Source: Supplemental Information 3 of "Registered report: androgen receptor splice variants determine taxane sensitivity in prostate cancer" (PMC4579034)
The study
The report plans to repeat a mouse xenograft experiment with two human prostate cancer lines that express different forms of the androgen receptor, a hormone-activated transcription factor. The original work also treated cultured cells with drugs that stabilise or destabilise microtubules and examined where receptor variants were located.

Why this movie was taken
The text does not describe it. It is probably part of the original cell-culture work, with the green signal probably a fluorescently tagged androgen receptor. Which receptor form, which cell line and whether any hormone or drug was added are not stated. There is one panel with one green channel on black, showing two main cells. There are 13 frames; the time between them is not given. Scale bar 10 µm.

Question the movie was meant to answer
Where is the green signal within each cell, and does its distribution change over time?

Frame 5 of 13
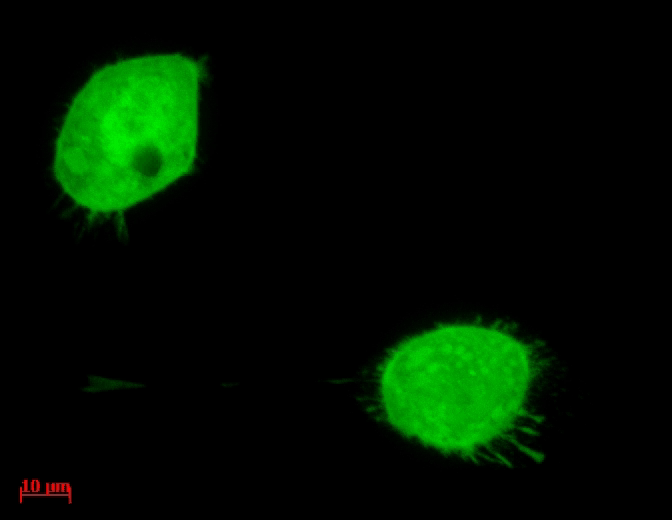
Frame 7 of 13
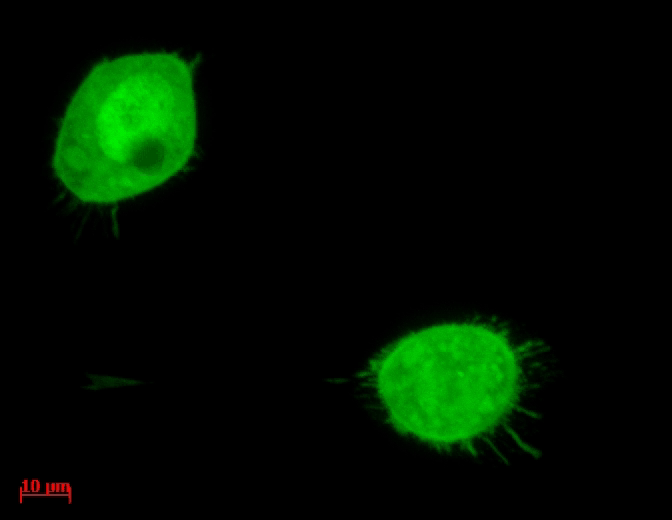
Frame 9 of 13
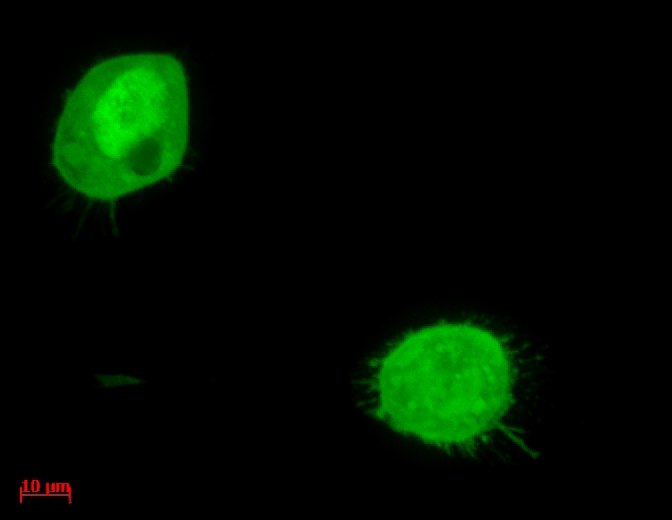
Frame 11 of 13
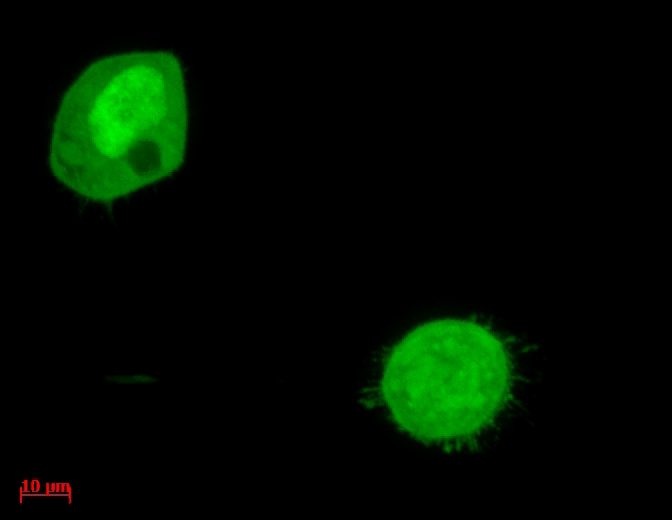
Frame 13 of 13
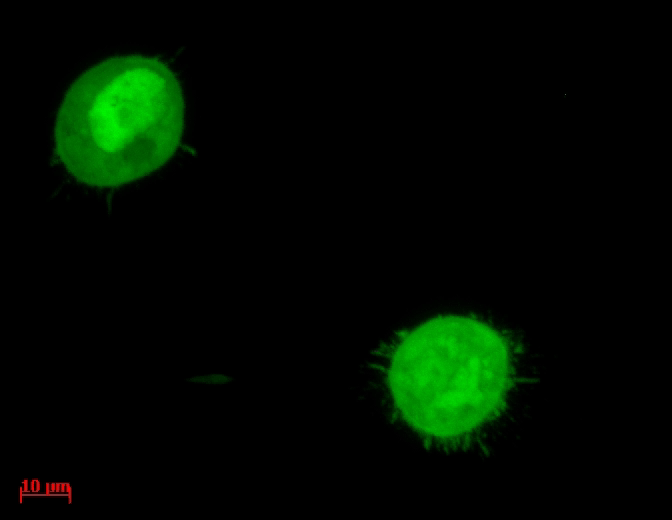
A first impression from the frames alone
Nuclear contrast rises by cytoplasmic dimming alone, after a lag and after contraction has begun. Frames: the nucleus-sized centre is about 1.3 times the cytoplasm up to frame 5. A sharp nucleus with dark probable nucleoli then emerges, and the ratio reaches about 1.7 by frame 13. The nuclear signal stays nearly constant while the cytoplasm loses over a quarter. Contraction is visible by frames 2-3, so rounding starts before the enrichment. Knowledge: receptor import should drain the cytoplasm and fill the nucleus. Inference: receptor may enter a nucleus that is growing taller, so its concentration stays level, or cytoplasmic receptor may be lost selectively by degradation or leakage while nuclear receptor is retained. A focus shift could explain part of it, but the contrast persists in frame 13 when substrate-level fibres are visible again.

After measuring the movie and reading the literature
Receptor collects in one shrinking cell's nucleus
In one of two shrinking cells the glowing signal, probably a tagged receptor, becomes about 1.8 times brighter in the nucleus than around it, because the surroundings dim while the nucleus looks steady; delayed movement of receptor into the nucleus is the likeliest cause but was not tested.

In one of two cells the reader's description holds. A nucleus outlined faintly in frame 1 becomes sharply brighter than its surroundings. With one nuclear outline tracked through the movie, the nuclear-to-cytoplasmic ratio stays near 1.2 for four frames, then climbs steadily to 1.80. Nuclear grey level wanders between 192 and 214 without trend, while cytoplasm falls from 174 to 110, as strongly far from the nucleus as beside it. Shrinkage starts earlier, from frame 2.

What causes this was not tested: the file has no z-stack, nuclear dye, second colour, treatment label or time base.

Simple refocusing fits poorly. A plane climbing into the nucleus should sharpen its edge and deepen its nucleoli; neither shows a trend. Against a fixed optical situation, the vacuole floor brightens from 0.26 to 0.68 of cytoplasm.

The weak part is 'by cytoplasmic dimming alone'. Pixel noise halves at similar brightness in the nucleus and in the second cell, not matched in four of the other five movies and only mildly in the fifth. Its cause is unknown, but grey levels in frames 1 and 13 may not mean the same concentration. The ratio within a frame survives a common scale change; the flat nucleus does not. Bookkeeping with assumed nuclear volumes agrees: importing all the lost cytoplasmic signal should raise a fixed-volume nucleus by 140 units or more, whereas a common loss of 25-32% plus a hidden nuclear gain of 27-40% fits. Two results oppose that. The lower cell stays bright, and s004, s005 and s006 hardly bleach. Selective cytoplasmic loss therefore remains open.

Contraction does not predict enrichment. The lower cell shrinks by 44% with no clear bright nucleus by eye. In s001 two contracting neighbours diverge, one rising from 3.15 to 3.69 with a flat nucleus, the other falling from 2.63 to 2.12. The five cells in the other four movies change by 9% or less from first to last frame.

The source paper does not discuss the movie; it plans tumour experiments and attaches six unlabelled files. In PC3 and HeLa cells tagged receptor enters the nucleus 20-30 minutes after agonist, with fairly uniform cytoplasm and a delay its authors attribute to rising nuclear permeability. A lag alone therefore needs no new mechanism.

Verdict: a real pattern in one cell, most likely (about 60%) ordinary delayed import seen through unstable brightness. Z-stacks with a nuclear dye and an inert second colour would decide.

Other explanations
1. Selective loss of cytoplasmic receptor (degradation or leakage) with nuclear retention: about 20%. FOR: nucleus flat, cytoplasm -37%, lower cell bright; the s001 lower cell shows that single cells can lose signal. AGAINST: that s001 cell lost more nuclear (33%) than cytoplasmic (17%) signal, and the noise drift weakens the flat nucleus.

2. Focus or cell-height change as main cause: about 10%. FOR: both cells round and the vacuole floor rises from 0.26 to 0.68 of cytoplasm, so plane or haze does change. AGAINST: no trend in edge width or nucleolar dip, and dimming far from the nucleus. Less mixing with cytoplasm would raise the nucleus rather than dim the cytoplasm (inference).

3. Nucleus growing taller so that imported receptor is diluted: about 7%. Nuclear area is flat (3,829-4,461 px); height is unseen, and swelling alone would have to be very large.

4. Contraction driving enrichment: about 3%. The most contracted cell shows no clear enrichment by eye and the two s001 cells diverge. Published work finds higher ratios with more nuclear force for mechanosensitive cargo and none for inert proteins.

5. Uniform bleaching or scaling alone: excluded for the ratio if the display is linear, since a common factor cancels; a display curve or offset changing between frames was not excluded.

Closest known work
Nearest: PMC4776155 (text opened; its figures not viewed). GFP-tagged receptor in PC3 and HeLa cells moves to the nucleus 20-30 min after agonist. Same: fairly uniform cytoplasm throughout, and a delayed change instead of rapid early depletion, modelled as nuclear permeability rising with time. Differs: agonist and timing known; no contraction or flat nuclear signal mentioned in the passages read. Left as new: only the flat nuclear grey level during contraction, in 1 cell, which this movie cannot establish.

PMC4695123 (opened at keywords): microtubule drugs slow nuclear recovery of full-length receptor but not of variants; notes disagreement with the 2014 study over ARv567. Differs: bleaching assay, no contraction or compartment bookkeeping.

PMC7614780 (opened at keywords): force on the nucleus changes transport; different cargo.

PMC10340777 (opened at keywords): review of microtubule drugs and receptor import.

PMC7399486 (abstract opening only): microtubule loss releases GEF-H1 and raises contractility, a possible but untested cause of the rounding.

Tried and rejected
The first nuclear threshold swallowed bright cytoplasm in frames 1-3, so a tracked outline was used. The first edge fit failed on an empty bin and was redone. The automatic mask failed for s005 in a check, ending that run; s005 and s006 were measured in a check. Automatic nuclear masks in s002 covered most of the cell, so hand-placed regions were used. Strict per-frame autoscaling: maxima vary and s006 brightens freely, so it is not obvious, but smaller gain changes are not excluded. A spectral check of blur against noise was too noisy to decide. The lower cell's nuclear ratio was not measured for want of a visible nucleus.

